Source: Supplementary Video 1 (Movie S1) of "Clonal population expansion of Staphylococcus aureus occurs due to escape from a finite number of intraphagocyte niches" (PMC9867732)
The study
The authors infect cultured macrophages with fluorescently marked S. aureus, and use imaging and a mathematical model to study what becomes of bacteria that macrophages take up.

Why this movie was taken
It follows infected living cells over time, to accompany endpoint counts made in fixed or single-time-point assays. The cells are human monocyte-derived macrophages from healthy volunteers' blood. They were given S. aureus NewHG-GFP on ice for 60 min, kept at 37 °C for 90 min, treated with lysostaphin (kills extracellular bacteria) for 30 min, then washed and given fresh medium before imaging. Left panel: GFP (green), reporting the bacteria. Centre: brightfield/phase contrast (grey), showing the macrophages. Right: overlay. 20x objective; one image every 10 min; 85 frames covering 14 h. No clock is printed, and the time between washing and the first frame is not stated. Scale bars 20 µm.

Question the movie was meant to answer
What happens to the GFP-marked bacteria and to the macrophages during the hours after extracellular bacteria are removed?

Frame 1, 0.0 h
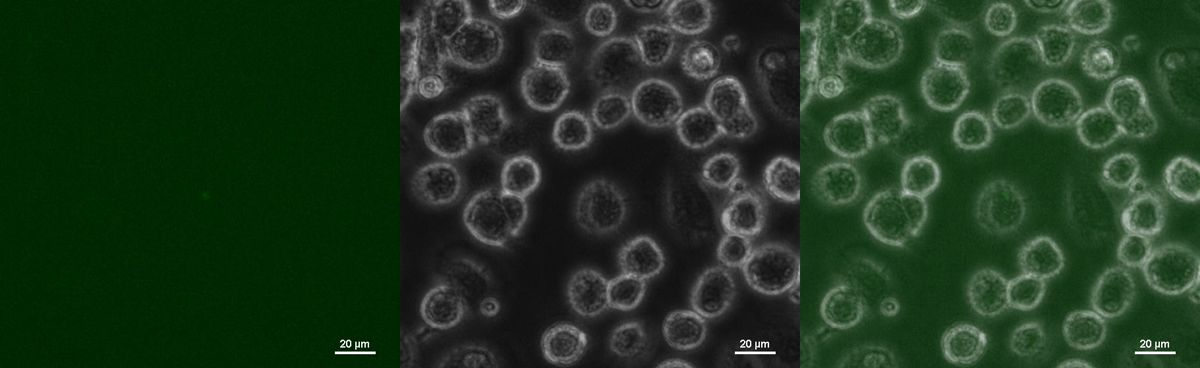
Human macrophages engulf Staphylococcus aureus into phagosomes, which normally fuse with lysosomes, acidify and fill with proteases, antimicrobial peptides and reactive oxygen species. S. aureus resists much of this: in other work some bacteria persist in mature phagolysosomes, and a few survivors can multiply and eventually burst the host. Lysostaphin cleaves the pentaglycine bridges of the staphylococcal wall but penetrates host cells poorly, so the bacteria that remain should mostly be intracellular. The movie therefore asks whether this protected remainder is cleared, held in check or able to grow.

At the start, the macrophages look intact. Most are rounded with sharp phase borders and granular cytoplasm, a few are spread thin, and many touch neighbours. The bacterial burden is very low: GFP shows one faint spot, which lies over a granular macrophage standing apart near the middle of the field. Its size and dimness suggest one coccus or a small cluster, probably in a phagosome, although a 20x view cannot separate inside from on the surface. The other macrophages are not necessarily uninfected, since they may have killed their bacteria already, or hold bacteria whose GFP is too dim to detect, partly because acidic phagosomes can quench GFP.

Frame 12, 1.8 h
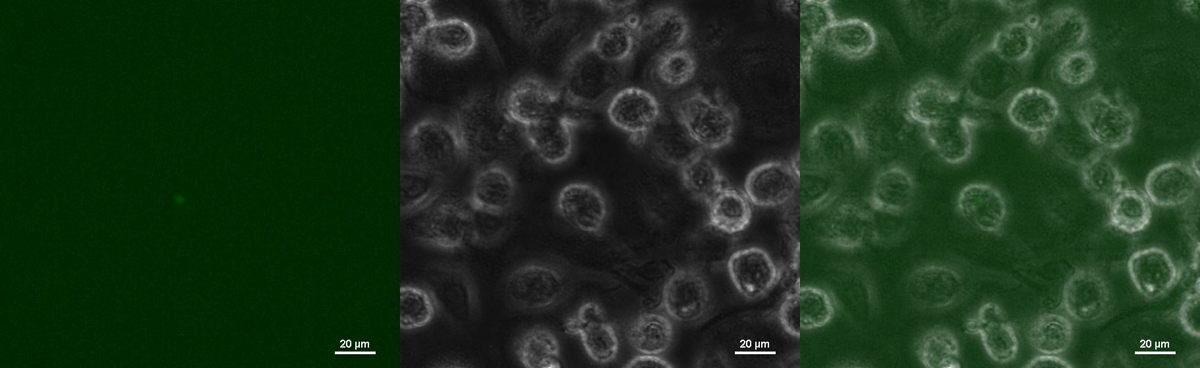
The macrophages are alive and moving, and many are flattening onto the substrate. Several rounded cells lose their bright phase rims and spread into thin, granular sheets, one within the first 20 min, while two near the infected cell come into contact. This is probably actin-driven spreading and re-adhesion, perhaps recovery from the ice step and washes.

The infected macrophage does the reverse, going from a diffuse outline to a more compact cell with a sharp rim from about 1 h. That could be retraction or a change in focal height, and is not in itself a sign of death.

Its GFP focus stays over the cell body throughout, which fits an intracellular position, though much of their shared displacement is field drift. The focus brightens about 2.5-fold and enlarges slightly. A few bacterial divisions could explain this, but so could better focus or less acid quenching of GFP. A weaker, diffuse patch shows over a macrophage at the field's edge from about 0.7 h and fades after about 1.2 h; it could be dim bacteria, or macrophage autofluorescence. No second focus persists, so the bacteria in the infected cell are neither visibly cleared nor spreading to neighbours.

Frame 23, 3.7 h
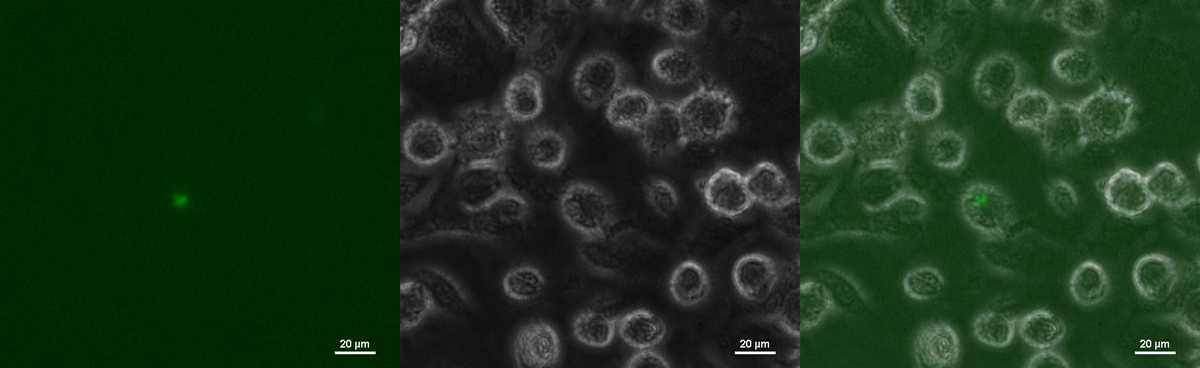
The surviving bacteria in the one clearly infected macrophage now appear to be multiplying, so this cell is failing to clear them. Their GFP focus stays compact at 2.2 h, then brightens and widens, becoming two-lobed by about 3.0 h and a brighter, irregular cluster by 3.7 h. Total GFP rises about sixfold from 1.8 h, a doubling roughly every 40 min. The growth in area as well as brightness makes division more likely than in the last note, although reduced acid quenching could add to it and single cocci are not resolved. The signal stays within the macrophage outline, probably in one phagosome or a few adjoining ones; the images cannot tell whether any bacteria have reached the cytosol.

The host still looks viable: it keeps its granular body and does not burst, but its rim softens by 3.7 h as it probably spreads or shifts in height. Nearby macrophages ruffle and rearrange their contacts. One looks like a cell within a cell at 2.2–2.5 h, which could be engulfment of a neighbour or simple overlap.

From about 2.8 h one other macrophage carries a very faint, diffuse GFP patch. It is not a compact focus, so it could be autofluorescent ingested debris or killed or quenched bacteria.

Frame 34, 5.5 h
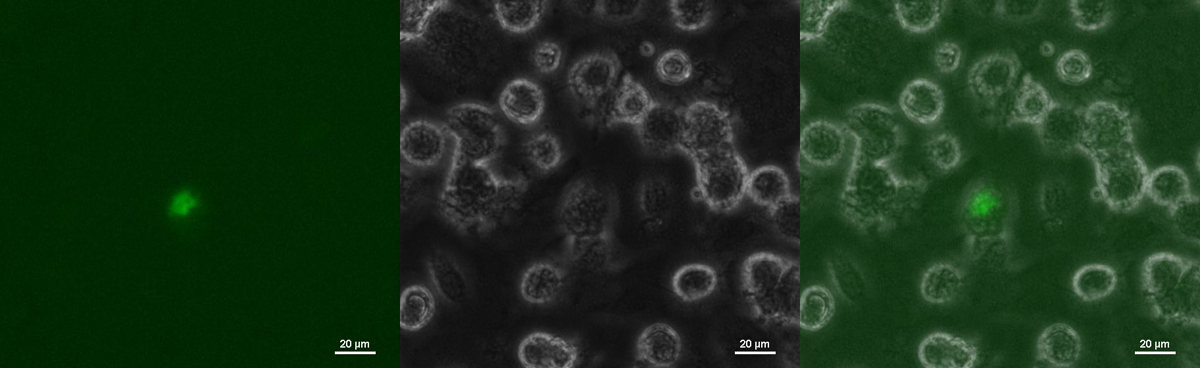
The bacteria keep multiplying inside the same macrophage, and host killing is now clearly losing to growth. Their GFP cluster enlarges steadily through the interval, roughly doubling in width and becoming a brighter, lobed mass by 5.5 h. That fits a couple of rounds of division, though flattening of the host could also spread the cluster sideways, and GFP area is not a bacterial count. The mass stays compact over one part of the cell, as expected if daughters remain clumped in a distending phagosome, although escape into the cytosol cannot be excluded.

The host flattens and its phase rim fades, but its granular body persists without blebbing or bursting, so it probably remains alive. A thin neighbour rounds up against it at 4.3 h, then spreads again and stays in contact, with no visible transfer of bacteria.

Elsewhere, two macrophages meet and join into one elongated outline by 5.2 h, either tight adhesion or fusion. No second GFP focus is growing.

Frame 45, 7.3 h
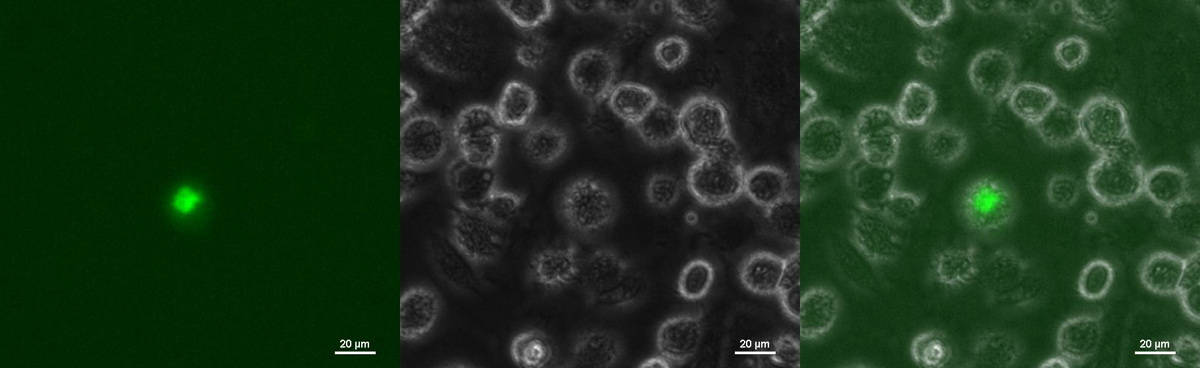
The bacteria continue to accumulate inside the same macrophage, but more slowly, and the clump now grows denser more than wider. GFP brightens steadily from 5.8 h to 7.3 h while the lobed mass broadens only slightly. Total GFP now takes about 1.6 h to double, against about 1 h in the previous interval, which suggests that confinement in one or more crowded phagosomes, nutrient limits or host killing is restraining growth. Stacking of cocci and relief of acid quenching also affect brightness, so this is a guide and not a division rate.

A diffuse GFP glow strengthens on the side of the host away from the clump, as if the cell body itself were lit. It could be GFP freed from broken cocci, out-of-focus bacteria, or light scattered by dense cytoplasm.

The host retracts into a round, granular cell by about 6.2 h and loses contact with the neighbour below it. This could be early stress or weakening adhesion, but uninfected-looking macrophages also round and respread here. The host does not bleb or burst.

The elongated pair noted earlier resolves into two rounded cells joined at a narrow contact by 7.3 h, which favours adhesion over fusion. The faint patch in one of them does not grow, and no neighbour acquires a clear GFP focus.

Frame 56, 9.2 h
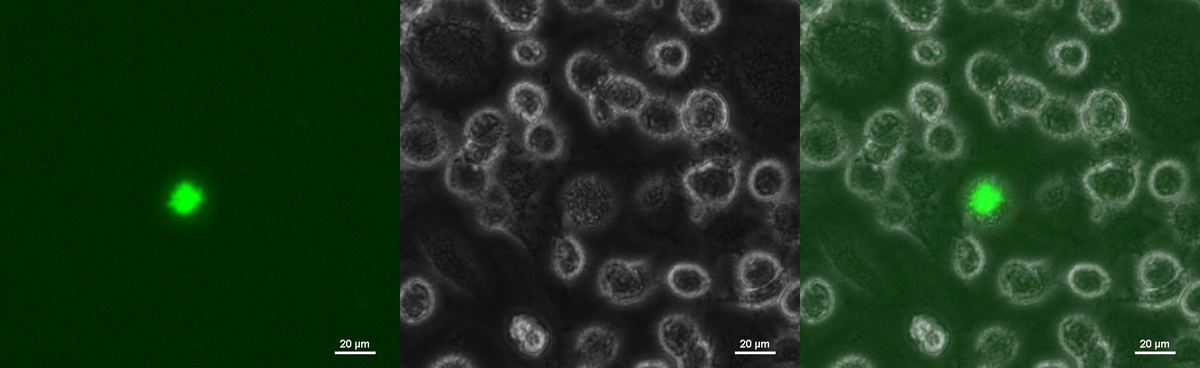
The infected macrophage probably loses its membrane integrity in this interval, abruptly, between 8.7 and 8.8 h. Until then it is round, and its rim is at its sharpest at 8.7 h. Ten minutes later the rim is gone, and the cell is a flat-looking, coarsely granular disc of about the same diameter. In the same step the diffuse GFP glow on its far side disappears, while the bacterial mass itself is unchanged. Other cells keep their rims, so this is not a focal shift of the whole field, and a spreading macrophage would have widened. The simplest reading is that the plasma membrane ruptured or became leaky and the soluble, dense cytoplasm escaped; a membrane dye would be needed to prove it.

The bacteria do not scatter. They stay clumped where they were and keep accumulating: the gaps between lobes fill in, giving a broad, nearly solid mass about 13–16 µm wide by 9.2 h. The signal is saturated at its centre, so growth may be understated.

A neighbour stretches against the host at 8.8 h and rounds up beside it by 9.2 h, without acquiring GFP. Another GFP-negative cell becomes lobed, then compact and phase-bright, possibly dying, so distress is not confined to the visibly infected cell.

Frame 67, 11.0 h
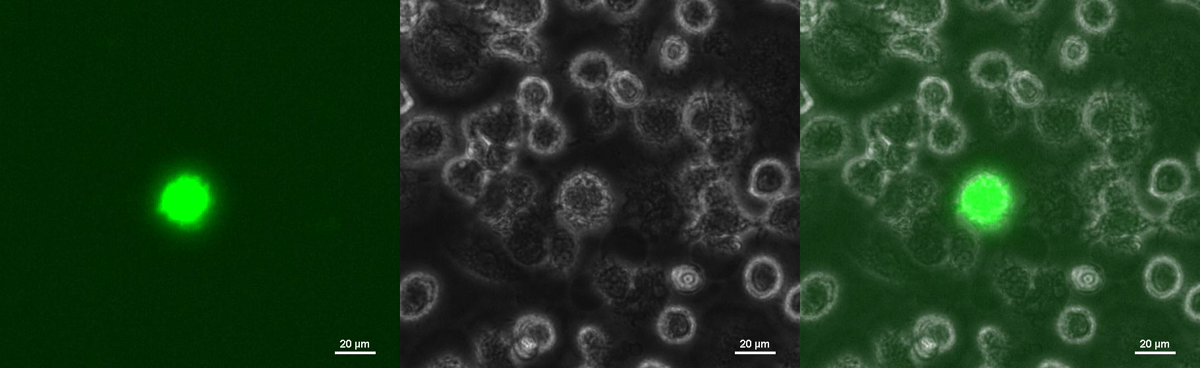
The bacteria, probably freed from a living host at 8.8 h, now speed up, and the nearest macrophages begin to die. The GFP mass expands slowly until about 9.5 h, then its diameter grows by about 16–20% every half hour, reaching roughly 24–28 µm at 11.0 h and covering nearly all of the host's remains. Release from phagosomal killing and access to fresh medium would explain this, although the timing is only suggestive. Glare from the saturated signal exaggerates the width.

The smooth host rim does not return. The bright, ragged ring seen by 10.7–11.0 h coincides with the edge of the GFP mass and is made of refractile beads, so it is probably packed cocci.

The neighbour that rounded up beside the host flattens at 9.5 h and extrudes a smooth, empty, spherical balloon. A macrophage on the opposite side does the same at 9.5 h and another below by 9.8 h, all within about 50 µm. Some balloons swell to 15–20 µm, and the flat, granular cell bodies become still. This looks like swelling, lytic death. Secreted pore-forming toxins are a plausible cause, since leukocidins such as LukAB kill primary human macrophages (PMC4466499), but nothing here reports toxin.

Other macrophages still spread and move, and none gains a clear GFP focus.

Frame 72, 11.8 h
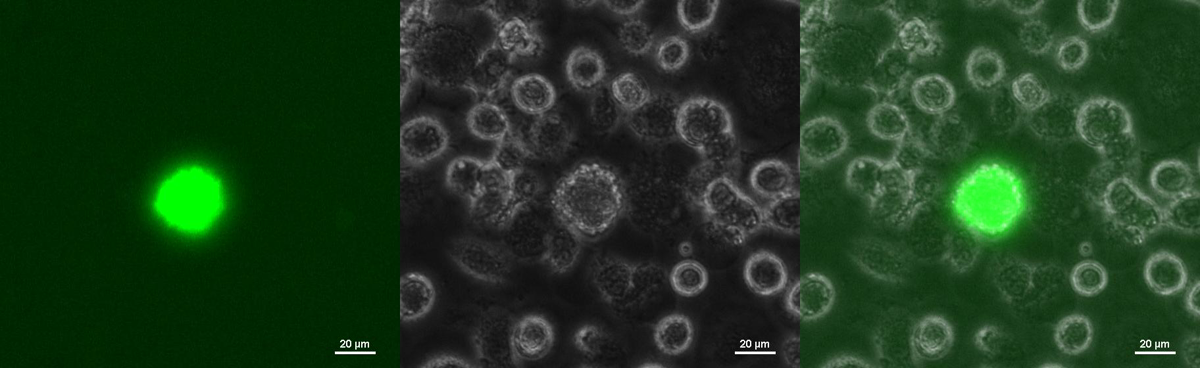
The bacterial mass now outgrows the remains of its macrophage. GFP widens steadily from 11.0 h to 11.8 h, by about a third, and the phase outline grows with it by more than a quarter in diameter, so this is real expansion and not only glare. If the mass is roughly spherical, its volume would at least double, compatible with about one bacterial generation or slightly more.

The rim becomes thick, beaded and slightly angular, probably because cocci are packed up to the edge. With the host's smooth rim already lost at 8.8 h, the likeliest reading is a cohesive colony growing on a dead cell, perhaps with remnants of membrane still around it. No scattering of bacteria is visible.

The neighbours that ballooned stay flat, granular and almost motionless, as expected of dead cells, while their balloons grow faint. Other GFP-negative macrophages still change shape: one rounded cell beside the colony flattens, while another further away rounds up. None acquires a clear bacterial focus, so growth remains confined to the original site.

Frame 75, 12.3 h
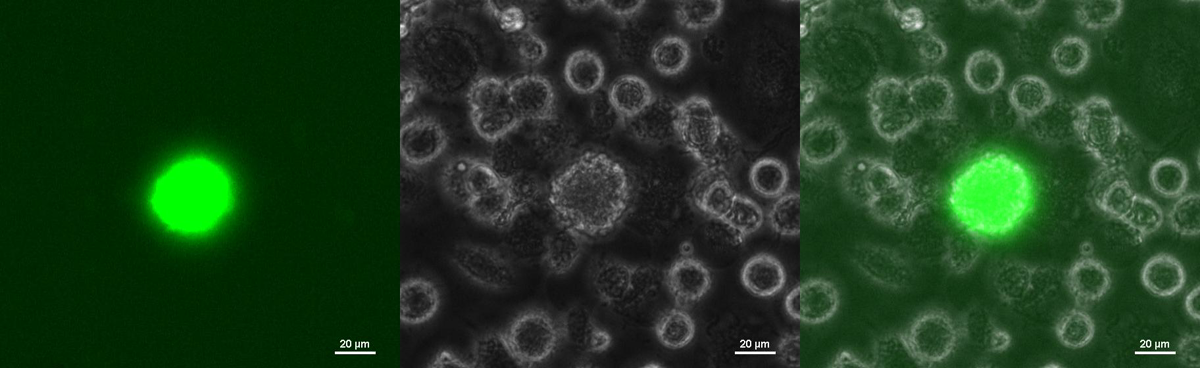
The bacteria are still multiplying as one cohesive mass, which is now clearly a colony and no longer a stuffed macrophage. From 11.8 h to 12.3 h the GFP area and the phase outline widen together without a jump, the GFP by almost 20% in diameter. The mass is now nearly 40 µm across, against about 20 µm for rounded neighbours. Its margin is coarse and beaded, with no smooth membrane rim, as expected if the host ruptured at 8.8 h and the daughters have stuck together since. Torn host membrane could still cover part of the surface; phase contrast cannot show it.

Several GFP-negative macrophages further out remain motile. Thin strands link several cells at 12.0 h; by 12.2 h most have retracted and the cells gather into a touching cluster, which at 12.3 h resolves into about three rounded lobes. This fits contractile retraction and adhesion. The ballooned cells next to the colony do not move. No cell acquires a clear GFP focus, and no bacteria visibly scatter.

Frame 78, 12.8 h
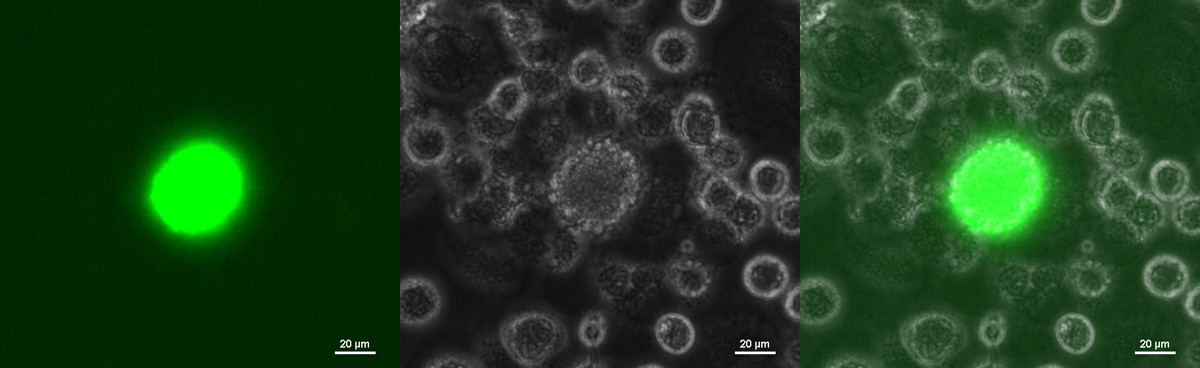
The bacteria keep dividing as a single cohesive colony, with no sign yet that they are slowing or being contained. GFP area and the phase outline widen together at each step, the GFP by almost 20% in diameter, to roughly 45 µm. A spherical mass would have gained about 65% in volume in 30 min, more than a flattening one, so this is only a rough guide to division.

Expansion is lopsided: the edge facing the dead, ballooned neighbour below stays nearly fixed while the opposite side advances by about 7 µm, although surrounding cells show little drift. That cell body, or attachment of host remnants, may obstruct or anchor the edge. The margin develops distinct refractile beads, too large for single cocci and probably small clusters.

The three-lobed macrophage cluster separates, leaving one rounded cell beside flattened ones, so its joining was reversible. Elsewhere a rounded macrophage loses its bright rim by 12.7 h and becomes a flat, granular disc, much as the dying neighbours did, so the zone of damaged cells may be widening. No cell gains a clear GFP focus, so neither uptake nor spread from the colony is visible.

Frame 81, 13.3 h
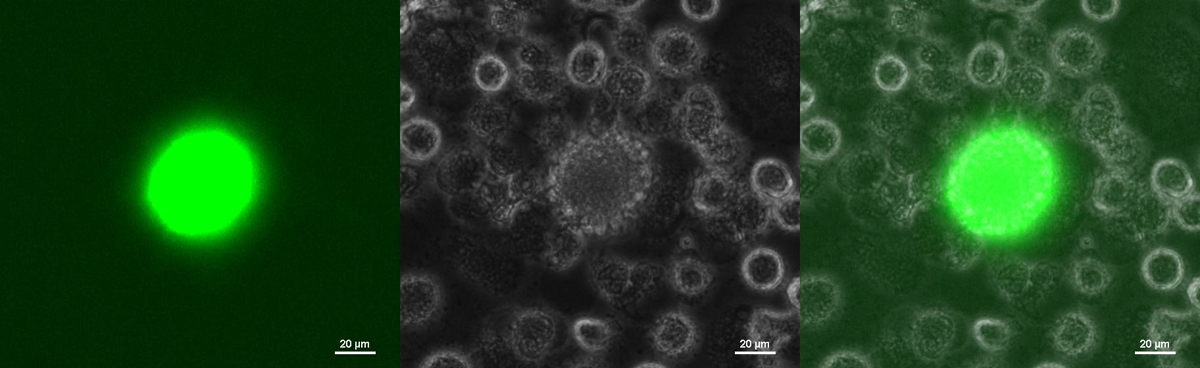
The bacteria are still dividing as one cohesive colony, and nothing in the neighbourhood is restraining them. GFP area and the phase outline widen together at every step, the GFP again by almost 20% in diameter, to roughly 55 µm. The pace resembles the previous half hour, so there is no clear sign of nutrient limitation or crowding, although saturation hides any change in density inside.

The lopsided expansion continues: the edge against the dead neighbour below hardly moves while the opposite margin advances, supporting local anchoring or obstruction. That advancing margin looks frayed, with fine radial streaks, by 13.2–13.3 h. These may be clusters bulging outward or out-of-focus light from a thicker colony, and no bacteria visibly detach.

The surrounding macrophages now begin to fail together. Cells on several sides of the colony lose their bright rims and become flat, granular discs, so that by 13.3 h bright rims cover only about half as much area around the colony as at 12.7 h. Living macrophages flatten too, but loss of rims in so many cells at once, after the earlier ballooning, makes lytic damage more likely. One elongated macrophage rounds into a small phase-bright cell by 13.0 h, so some still respond. None acquires a GFP focus.

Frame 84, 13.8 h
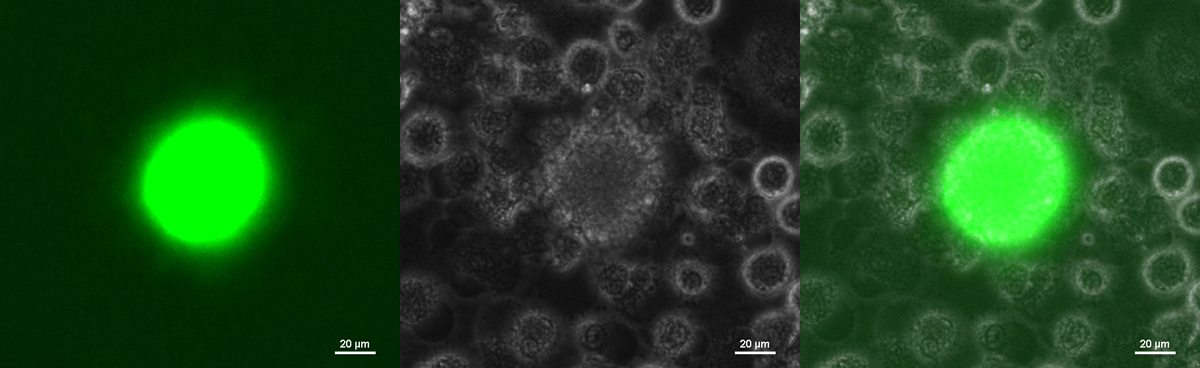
Macrophages all around the colony now appear to be dying, while the bacteria keep dividing as one cohesive mass. Bright phase rims near the colony fall to less than half their 13.3 h level, leaving flat, granular cell bodies that barely move. Smooth, empty, spherical balloons appear beside one cell by 13.5 h and beside at least five by 13.8 h. They have the same form as those on the neighbours that failed after 9.5 h, and fit swelling and lytic death better than thin lamellae. That suggests a diffusible factor from the growing colony, probably secreted toxins, though exhausted medium or products of dead cells are alternatives and no death dye was used.

The GFP area and phase outline widen at every step, the GFP by about 16% in diameter, to a little over 60 µm. This is slightly slower in proportion than the previous half hour, which may be the first hint of a limit or only the effect of saturation.

Expansion becomes less lopsided: the edge against the dead cell below now advances by about 4–5 µm, nearly as much as the opposite side. The colony has probably overcome or grown over whatever held it. Its coarse beads give way to a finer, frayed margin, though softer focus would look similar. No separate GFP focus appears, so dissemination is still not visible.

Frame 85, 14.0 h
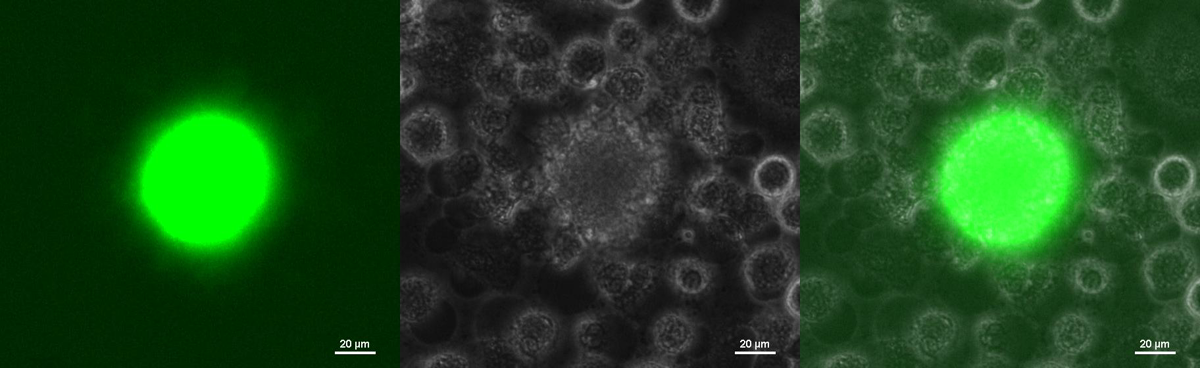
The bacteria are still growing as one cohesive colony when the movie ends, surrounded largely by macrophages that look dead or dying. The GFP area widens by about another 5% in 10 min, to roughly 65 µm, and the frayed phase margin moves out with it. If sustained, this implies volume doubling in roughly 45 min for a sphere, or longer for a flattening mass, though saturation and glare make this approximate.

Most macrophages around the colony are flat, granular and still, with smooth balloons beside at least six; only a few, mainly further away, keep bright rims. They remain without a clear GFP focus, so they seem to be killed from outside, probably by secreted toxins, and not by bacteria growing within them. A death dye would be needed to confirm this.

Over 14 h, a single faint focus that outlasted lysostaphin multiplied within its macrophage. The host probably lysed abruptly at 8.7–8.8 h without scattering its bacteria, which then grew faster as one colony. Nearby macrophages ballooned within about an hour and most others in the last hour. No spread of bacteria to neighbours is visible. One field cannot show how often macrophages fail this way.

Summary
Macrophages take S. aureus into phagosomes that acidify and kill most cocci; a survivor shielded from lysostaphin can found a new population. Here one faint GFP focus lay over one macrophage at 0 h and brightened about 2.5-fold by 2 h. It became two-lobed (3.0 h) and a lobed mass (5.5 h), so killing was losing to division. GFP doubled about every 40 min at 2–3.7 h but only every 1.6 h at 5.5–7.3 h, as the bacteria packed inside the round host. Between 8.7 and 8.8 h the host lost its phase rim for good and its diffuse cytoplasmic glow together, so it probably lysed abruptly, without scattering bacteria. From about 9.5 h the mass grew faster, widening from about 24 µm at 11.0 h to 65 µm at 14.0 h as one cohesive colony. Three macrophages within about 50 µm put out smooth balloons at 9.5–9.8 h and went still. From about 12.7 h most others near the colony lost their rims, and many ballooned by 14.0 h. None gained a clear, growing bacterial focus.

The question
The movie answers for one macrophage: bacteria outlasting lysostaphin were not cleared, grew over the host (2–8.7 h), outlived its probable lysis (8.8 h) and then grew as a colony (11.0–14.0 h). It also shows that GFP-negative macrophages were not spared: they moved and changed shape for most of the movie, but those nearby failed after the host did. Three things remain open. Lysis is inferred from phase contrast and GFP, without a membrane dye. An intracellular start is likely but unproven at 20x. Clearance in GFP-negative cells cannot be judged, since killed, quenched and never-ingested bacteria look alike; a faint, non-growing patch in one other macrophage (2.8–10.7 h) could be either debris or controlled bacteria. One field with one focus gives no frequency of failure. In other human macrophage work, strain Newman persisted for 3–4 days before lysis (PMC2169301), whereas other strains emerged and formed microcolonies within 24 h after lysostaphin (PMC12333996).

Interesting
1. Growth slowed inside the host and sped up after its lysis, from about 10% to 16–20% in diameter per half hour, within an hour of 8.8 h. Loss of host restraint and access to medium could explain this, but saturation hides part of the earlier growth. Moderately sure. Test: confocal volumes with a membrane-integrity dye and a division reporter.

2. Macrophages near the colony ballooned and went still, first three close by, then most of those around it, without clear bacterial foci. Secreted leukocidins are a good candidate, since LukAB kills primary human macrophages (PMC4466499). Confident of the pattern, unsure of the cause. Test: a death dye, toxin mutants or neutralising antibodies, with distance from the colony as a variable.

3. Bacteria stayed in one colony after host lysis, and no neighbour visibly took any up. Clumping, perhaps through fibrin or surface adhesins, may hold them together, and the neighbours were failing. Unsure of the cause. Test: clumping-factor or coagulase mutants, or enzymatic dispersal.

